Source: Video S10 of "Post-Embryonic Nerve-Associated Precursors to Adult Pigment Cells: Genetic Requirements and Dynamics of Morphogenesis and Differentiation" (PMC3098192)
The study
The authors ask where the precursors of adult melanophores (black pigment cells) reside after embryonic stages, and which genes they need, using markers, dye labelling, mutants and time-lapse imaging during the larval-to-adult transformation.

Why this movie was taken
It is one of a set used to follow labelled cells relative to the hypodermis, the layer between epidermis and myotomes (muscle blocks) where adult stripes form. It shows a trunk explant from a Tg(mitfa::GFP) larva, cultured ex vivo and seen from the side; probably wild-type, not stated for this file. GFP (bright, greyscale) reports the mitfa promoter, active in melanophore precursors and in shared melanophore/iridophore precursors. Xanthophores, which are larger, also autofluoresce weakly in this channel. Single panel, dorsal apparently up. Red and yellow arrows are the authors' pointers to individual cells; the red ones in the first frame are near the dorsal myotome. Trunks were imaged every 20 or 30 min for 18–24 h; the exact interval here is not given. No clock or scale bar.

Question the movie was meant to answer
What do mitfa::GFP+ cells near the dorsal myotome do over time, and where are they relative to the hypodermis?

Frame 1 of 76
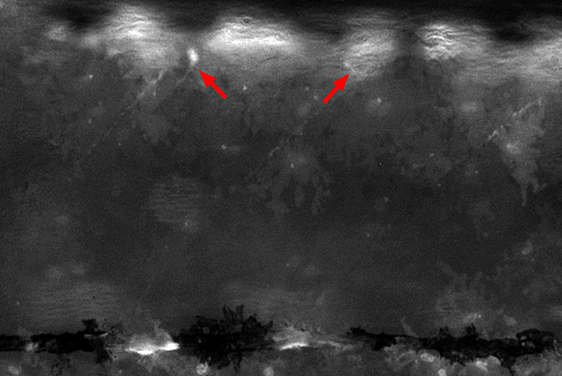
The adult pigment pattern is built in the hypodermis, the thin layer between skin and muscle, by precursors that must reach it from elsewhere. In zebrafish, neural crest-derived cells are known to persist beyond the embryo near dorsal root ganglia and peripheral nerves, and some later supply adult melanophores (PMC3098193). The mitfa promoter drives GFP in melanophore precursors and in precursors thought to be shared with iridophores, so the reporter shows pigment-cell competence before any melanin appears, not commitment to one fate.

At the start, the flank between the dorsal myotome edge and the lower row of melanophores holds few strongly labelled cells. Those melanophores, dark with melanin and spread into ragged processes, are probably early larval cells lined up along the horizontal myoseptum. Near the dorsal myotome, one precursor is compact and bright and extends a fine process ventrally; a second marked cell is much fainter against the tissue glow. Dim oblique strands nearby may be labelled processes following myosepta or nerves, and the broad, ruffled patches over the flank are probably weakly autofluorescent xanthophores.

The culture now tests whether the marked precursors stay at the myotome edge, divide, or move over the flank. A single side view cannot yet say whether they lie in the hypodermis or deeper.

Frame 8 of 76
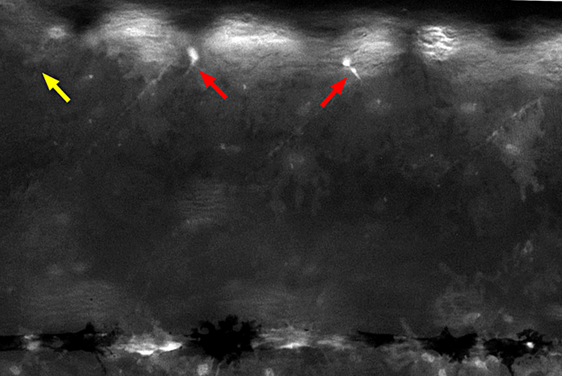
The second precursor at the dorsal myotome edge has become much easier to detect while barely changing position along the flank. Frames 1–5 hold one repeated image, so this change takes only three steps, about 1–1.5 h at the stated imaging rates. Its weak outline and fine ventral process sharpen into a bright, rounded body with a thickened process. Such a fast gain more likely means that the cell is moving outward from beside or beneath the muscle, with its process leading, than that mitfa transcription has risen, since new GFP takes time to fold and accumulate. Rounding of the cell or a local focus change could contribute. The first precursor holds its place, and its thin process varies in length, as if probing. At the newly pointed-to site, only a dim body lies nearby, dorsal to the pointer, with no clear process yet.

The melanophores along the lower row have drawn their pigment into compact masses, and the central one then partly re-expands. This probably reflects melanosome transport along microtubules within stationary cells, not migration.

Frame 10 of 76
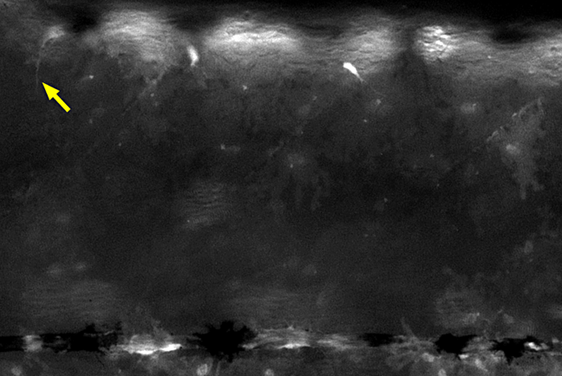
A third precursor at the dorsal myotome edge now sends a long, thin process ventrally over the flank. The process is barely traceable at first, and by the current frame it arcs clearly from a dim body down to the authors' pointer. Extension within two frames (about 40–60 min, if the stated imaging rates apply) suits actin-driven protrusion, though part of the process may simply have entered focus.

The second precursor has become a tapered cell: its rounded body and thick process merge, the body shifts slightly ventrally, and a finer thread extends ahead. The cell is probably drawing its bulk into the process, an early step of migration. The first precursor stays put, and its short ventral process becomes less distinct, so probing need not commit a cell to moving.

All three point ventrally, perhaps following a shared tissue cue. Their depth relative to the hypodermis remains unresolved.

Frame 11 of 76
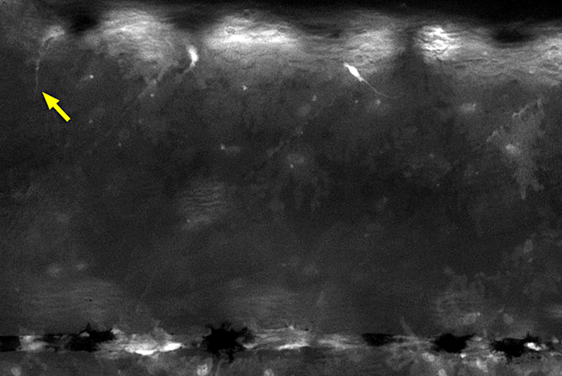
All three precursors at the dorsal myotome edge now have ventral processes, but only the second is clearly moving its body. It has become a spindle whose body sits slightly farther ventrally, while its leading thread lengthens and curves to run partly along the flank. Body and thread advancing together fits migration better than a focus change, with actin-driven protrusion probably leading and contraction pulling the body after it.

The third cell's process reaches a little farther ventrally and gains a small bead, perhaps cytoplasm or organelles moving along it, while its body stays dim and in place.

The first precursor's body also holds position, yet it sends out a thicker, hooked process that bends away from the second cell. Its earlier loss of a distinct process was therefore not a lasting withdrawal. The differing bends suggest that each cell follows local substrate as well as any shared ventral cue. Sharp outlines over the flank fit a superficial path, but do not prove entry into the hypodermis.

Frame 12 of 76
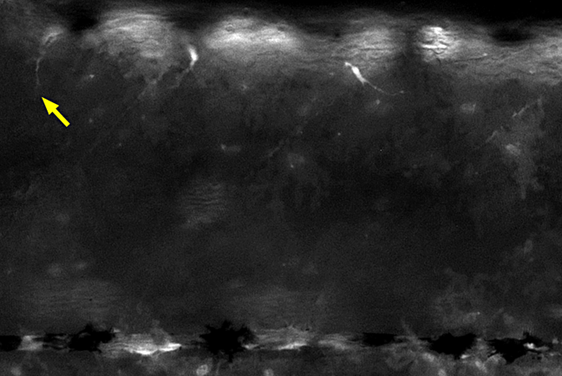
The second precursor is pulling itself over the flank while its rear still holds on. Its bulk slides ventrally into the base of the leading process, but a small knob stays near its old site at the dorsal myotome edge, joined by a narrow neck. This suggests cytoplasm and probably the nucleus move forward before the rear adhesion lets go. The leading thread now runs farther along the flank and ends in a small bead, perhaps a tip swelling that tests the substrate.

The first precursor is starting to resemble it: its brightest part shifts slightly ventrally, its dorsal end thins, and its process lengthens away from the second cell, with a faint possible second branch. Branching would fit continued sampling of direction, since the cell has not left the edge. The third cell's process gains only slightly in length, and its body stays dim and in place.

The second cell's behaviour strengthens the case for migration, but its depth remains unresolved.

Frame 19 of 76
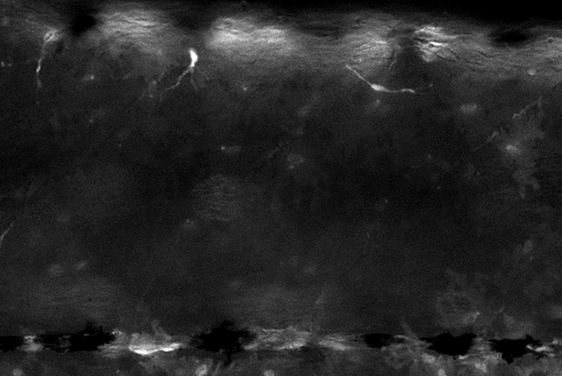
The second precursor moves its bulk forward along a path its own process had already laid. Its body travels ventrally and along the flank into the former leading process, mostly by frame 17, then stalls. The front keeps pace: although the bright part of the leading process advances little, a faint filament now reaches about as far beyond the old tip as the body has moved. The cell is now bipolar, with a long, thin trailing process still reaching its old site at the dorsal myotome edge, so the rear has stretched rather than let go. This probably reflects the nucleus and cytoplasm being pulled between persistent adhesions at both ends.

The first precursor's body stays at the edge. Its hooked process straightens and extends ventrally, and by now a shorter second branch diverges from its base, supporting the earlier hint of branching and continued sampling of direction. The third cell's process thickens and brightens, perhaps as cytoplasm enters it, but its body holds position.

Farther ventrally, a slender labelled process, probably from another mitfa::GFP+ cell, has entered from beyond the field. None of this resolves depth.

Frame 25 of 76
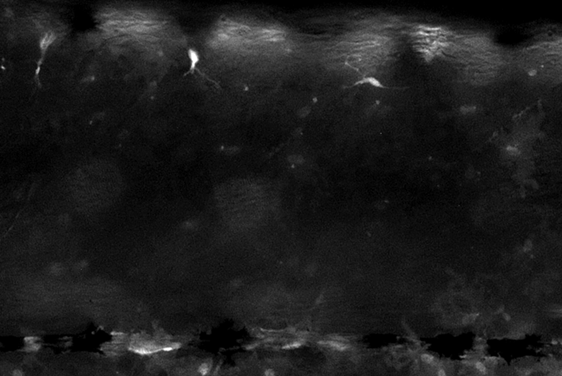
The two brightest precursors are changing direction rather than moving steadily ventrally. The second cell stops advancing: from about frame 22 a new process sprouts from the rear of its body, thickens, then stretches back along the flank, opposite to the leading process. That leading process thins, and the body, now arched, shifts slightly back and dorsally. The old tether to the dorsal myotome edge thins to a kinked thread but persists. The cell has probably moved its main site of actin protrusion, with tension in the tether perhaps helping to pull the body back.

The first precursor makes a similar choice without leaving the edge. Its longer process shrinks to a stub while the shorter branch extends toward the second cell and frays at its tip, so its branching was indeed directional sampling.

The third cell's body brightens into a frayed brush, and its process tip forks, with little net advance. The slender process farther ventrally has nearly faded, through withdrawal or loss of focus. Any shared ventral cue must therefore be weak or intermittent; depth remains unresolved.

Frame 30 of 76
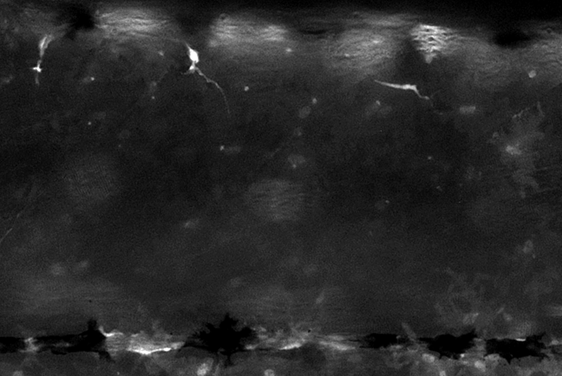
The second precursor has released its hold on the dorsal myotome edge and resumed travelling, so the reversal in my last note was a brief trial. Its backward process shortens to a stub by frame 28, while the old tether straightens and thickens, as expected if tension rises or cytoplasm flows into it. The tether's tip then leaves its old site between frames 28 and 30 and is drawn in behind the body, which moves along the flank. Rear adhesion probably failed under actomyosin pull, ending the stall. The front now bends ventrally, with a faint thread ahead.

The first precursor keeps its body at the edge but commits more to one branch, which lengthens steadily and curves ventrally. The third stays anchored; the bead on its process brightens and sprouts short side spikes only in the current frame, perhaps a new branch point.

One cell has thus clearly departed from the myotome edge, but this view still cannot place it within the hypodermis.

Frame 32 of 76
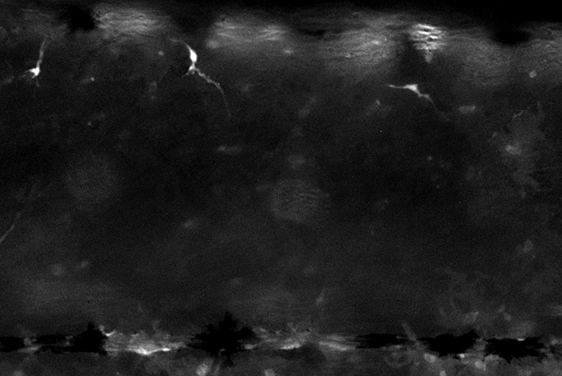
The third precursor is now probably starting to leave the dorsal myotome edge. The bead on its process swells into the cell's brightest part, while the thick, frayed dorsal portion thins to a strand. The bead thus looks less like the simple branch point I suggested and more like the site into which cytoplasm, perhaps with the nucleus, is moving, as in the second cell earlier. It also extends a side process along the flank, away from the other two cells.

The second precursor continues its release: its tail shortens faster than its body advances, and its front thread reaches farther ventrally, consistent with rear contraction coupled to leading protrusion.

The first precursor's body narrows and appears joined dorsally by a thin strand, perhaps a developing tether, though a small focus change may have revealed it. Its long process roughens with small bumps and barely lengthens, while its body hardly moves. Departure therefore seems staggered from cell to cell; depth is still unresolved.

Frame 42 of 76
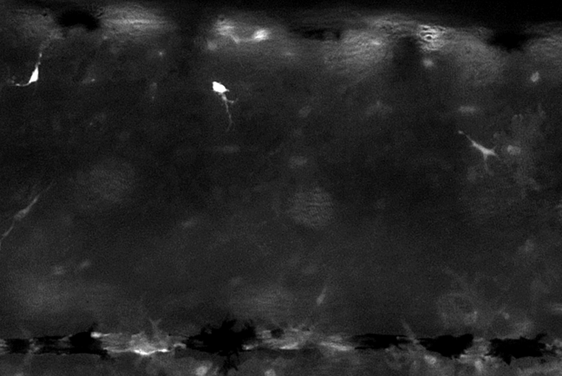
Two precursors have now left the dorsal myotome edge. The first loses its dorsal strand by frame 36 and pulls its body into its former process. It becomes a bright, lobed mass, then a single compact body with a short, forked process. Actomyosin contraction has probably broken its rear hold. The lobes could be cytoplasm bunching or blebbing, and the rounding could precede division, but no separate daughters are visible.

The second, freed earlier, moves slowly until frame 35, then about twice as fast ventrally and along the flank as a spindle, now forked at its front beside a probable xanthophore. The third concentrates its bulk in a wedge-shaped body but stays tethered dorsally.

In the lower row, beside the central melanophore, a new dark body emerges: a faint, fluctuating cloud from about frame 29, ring-like at frame 34 and a compact disc by frame 38. It then spreads and gathers by turns. Its total darkness increases, so it is probably a young melanophore gaining melanin, though a pigmented cell rising from deeper tissue could look the same.

Farther ventrally, the slender process seen before thickens, and a spindle-shaped swelling, probably its cell body, advances dorsally. Travel is therefore not uniformly ventral. A blurred bright patch at the myotome edge may be another precursor, perhaps deeper. Depth relative to the hypodermis is still unproven.

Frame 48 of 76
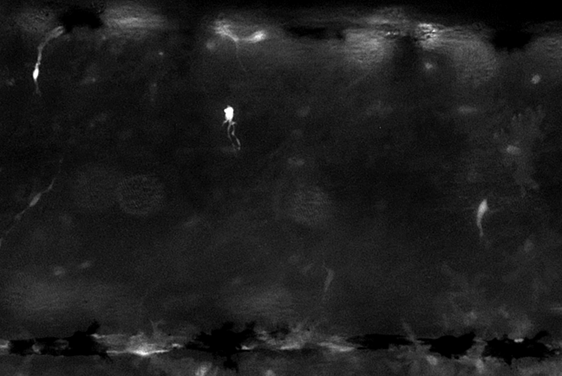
The two freed precursors now travel mainly ventrally, with bodies following their leading processes. The first rounds up through frame 44, then elongates and trades its single forked process for several thin, roughly parallel ones, advancing without a tail. It has not visibly divided, so rounding more likely reflected contraction between protrusive bouts. The second drops its rear process and side arms and turns from its oblique path to a nearly straight ventral one, ending as a compact spindle well past the probable xanthophore.

The third weakens my view that it was leaving: its side process along the flank withdraws by frame 46, while its body narrows and its dorsal tether thickens, probably as cytoplasm flows back.

The blurred patch at the dorsal myotome edge resolves into a branched labelled structure with a fine ventral process, supporting another precursor there, though focus may contribute. The spindle farther ventrally keeps moving dorsally, as does a faint labelled cell above the lower melanophores, so ventral travel is not shared by all. Depth remains unproven.

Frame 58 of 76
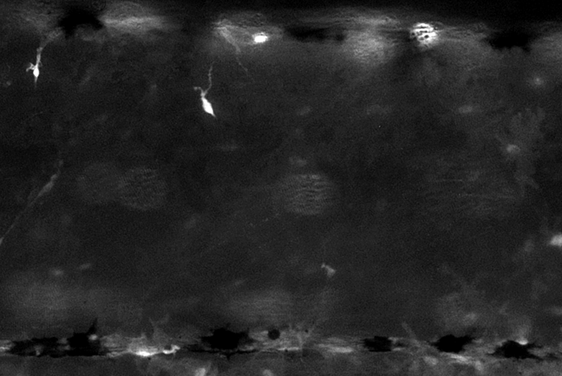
The two freed precursors now abandon their ventral course, so my picture of steady ventral travel held only briefly. The first sprouts a dorsal process from its rear at frame 51 and by frame 53 is bipolar, pulled between two long processes. Its ventral process then withdraws, and the body jumps dorsally, with a branch pointing back toward the myotome edge. Leading and trailing ends have swapped, probably as Rac-driven protrusion and contractility exchanged poles.

The second turns more gradually: its front forks by frame 50, the ventral branch is lost, and the body follows the branch running along the flank, reaching the field edge by frame 58. Competing protrusions thus seem to choose the path.

The third stays tethered, adding short side processes. Part of the branched structure at the dorsal edge condenses into a bright, rounded body, perhaps contracting or preparing to divide, while the fine ventral process remains with the other part; two cells may be present. Depth is still unproven.

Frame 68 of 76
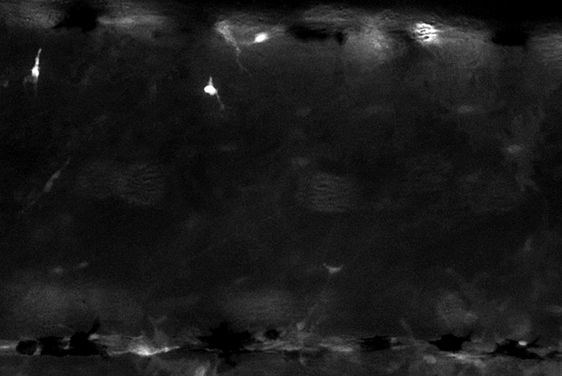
The first precursor reverses again, so its dorsal trip does not become a return to the myotome edge. Its rounded body is drawn quickly toward its long dorsal process by frame 61, then slows. By frame 65 the tip of that process meets, at least in this projection, the branched labelled structure at the edge. It then withdraws to a stub by frame 68, while a thin ventral process, first seen at frame 64, lengthens. The site of actin protrusion has probably switched poles once more. Contact repulsion is a possible cause: in neural crest cells, N-cadherin contacts inhibit protrusion and Rac1 there and promote both at the free edge (PMC2913244). One episode cannot separate this from a spontaneous reversal.

The third precursor's dorsal process draws back from the edge in small steps from frame 63 and ends as a short taper by frame 68, while its body stays put. The neighbouring ventral process remains sharp, so a general loss of focus is unlikely, but a thin remnant could be too faint to see.

The second turns dorsally at the field border and is gone after frame 63. The rounded body at the dorsal edge shows no daughters, weakening the idea of division. The ventral spindle edges dorsally, its tail shortening, then stops. Depth remains unproven.

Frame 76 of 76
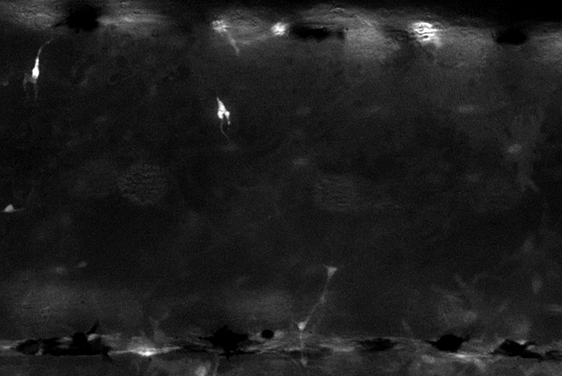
The first precursor makes a net move ventrally, so its latest change of direction becomes real travel. It briefly fans out two ventral processes at frame 69, keeps one, and barely moves until frame 73. Its body then slides into that process by frame 75, leaving a forked front and a thin leading thread. Protrusion again comes first, with contraction probably bringing the body forward in a burst.

The third precursor stays in place, but a thin dorsal thread reappears from frame 70 and reaches the myotome edge, so the process either re-extends or had only become too faint to see. The ventral spindle reverses, moving ventrally and shortening. The rounded dorsal cell slides along the edge without dividing. The small dark body beside the central melanophore is now a compact disc almost as dark as that cell, supporting melanin gain. Nearby, a beaded strand brightens below the faint cell and crosses the row, perhaps from cytoplasm flow, focus, or another precursor emerging near the horizontal myoseptum.

Overall, two precursors left the dorsal myotome edge and wandered over the flank by intermittent, reversible steps. That fits a source for hypodermal cells, but this view never proves their depth or fate.

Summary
Zebrafish mitfa::GFP+ precursors, already competent for pigment fate, sit at the dorsal myotome edge, and some disperse over the flank by stepwise crawling. Frames 1–5 repeat one image, so times count from frame 5. Assuming 20-min intervals, the 71 real steps span 23.7 h, within the stated range; 30 min would give 35.5 h.

- 0–2 h (frames 5–11): Three precursors extend ventral processes.
- 2.3–8.3 h (frames 12–30): The second moves its body into its process, stalls on a stretched rear tether, tries the reverse direction, then lets go between frames 28 and 30.
- About 10.3–12.3 h (frames 36–42): The first detaches and rounds up. A small dark body appears in the lower melanophore row.
- To 14.3 h (frame 48): Both freed cells travel mainly ventrally.
- 14.7–23.7 h (frames 49–76): The second turns along the flank and leaves view after frame 63. The first reverses dorsally, then ventrally, ending close to its frame 48 position.

The third probably shifts its bulk down its process by frame 34, then goes no farther and is still linked to the edge at the end. Protrusion usually precedes body movement, probably through actin-driven extension and rear contraction. No division is visible.

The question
Partly answered. Some mitfa::GFP+ cells near the dorsal myotome leave it and wander over the flank, while others stay at or linked to the edge. Frames 11 and 30 show the second cell extending, then freed from the edge; frames 30 and 48 show the first cell before and after departure. Frame 76 shows the third still reaching back to the edge. Movement is intermittent and reversible, not a steady ventral stream.

Sharp outlines beyond the muscle edge fit entry into the hypodermis, but a single lateral view cannot prove depth. The early brightening of the second cell suggests emergence from deeper tissue, though focus could explain it. None of the three followed cells is seen to gain melanin.

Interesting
1. Reversible polarity. The first cell swaps front and rear twice (frames 51–68). Its second swap coincides with its dorsal process apparently meeting another labelled structure (frames 64–65), as in contact repulsion, but a spontaneous switch is possible. I am confident of the reversals, not the cause. Image Rac activity and F-actin with faster three-dimensional imaging, and score reversals with and without contact.

2. A new dark body in the melanophore row. It is absent at frame 20, a disc by frame 38 and nearly as dark as its neighbour by frame 76. It is probably a young melanophore gaining melanin; a pigmented cell rising from depth is the alternative. Follow it in brightfield depth series with a nuclear reporter.

3. A dumbbell-shaped labelled structure at the same row. By frame 76 a strand joins two swellings and continues past the row. It could be one stretched cell, two linked cells, or cells emerging along a nerve near the horizontal myoseptum. Confidence in any reading is low. Combine nuclear and membrane reporters with a nerve label.

4. Unequal departure. The third cell stays linked to the edge while two others leave. It may differ in adhesion, maturity or position, but three cells are too few to explain it. Photoconvert many precursors, score departure and fate, then alter adhesion in single cells.

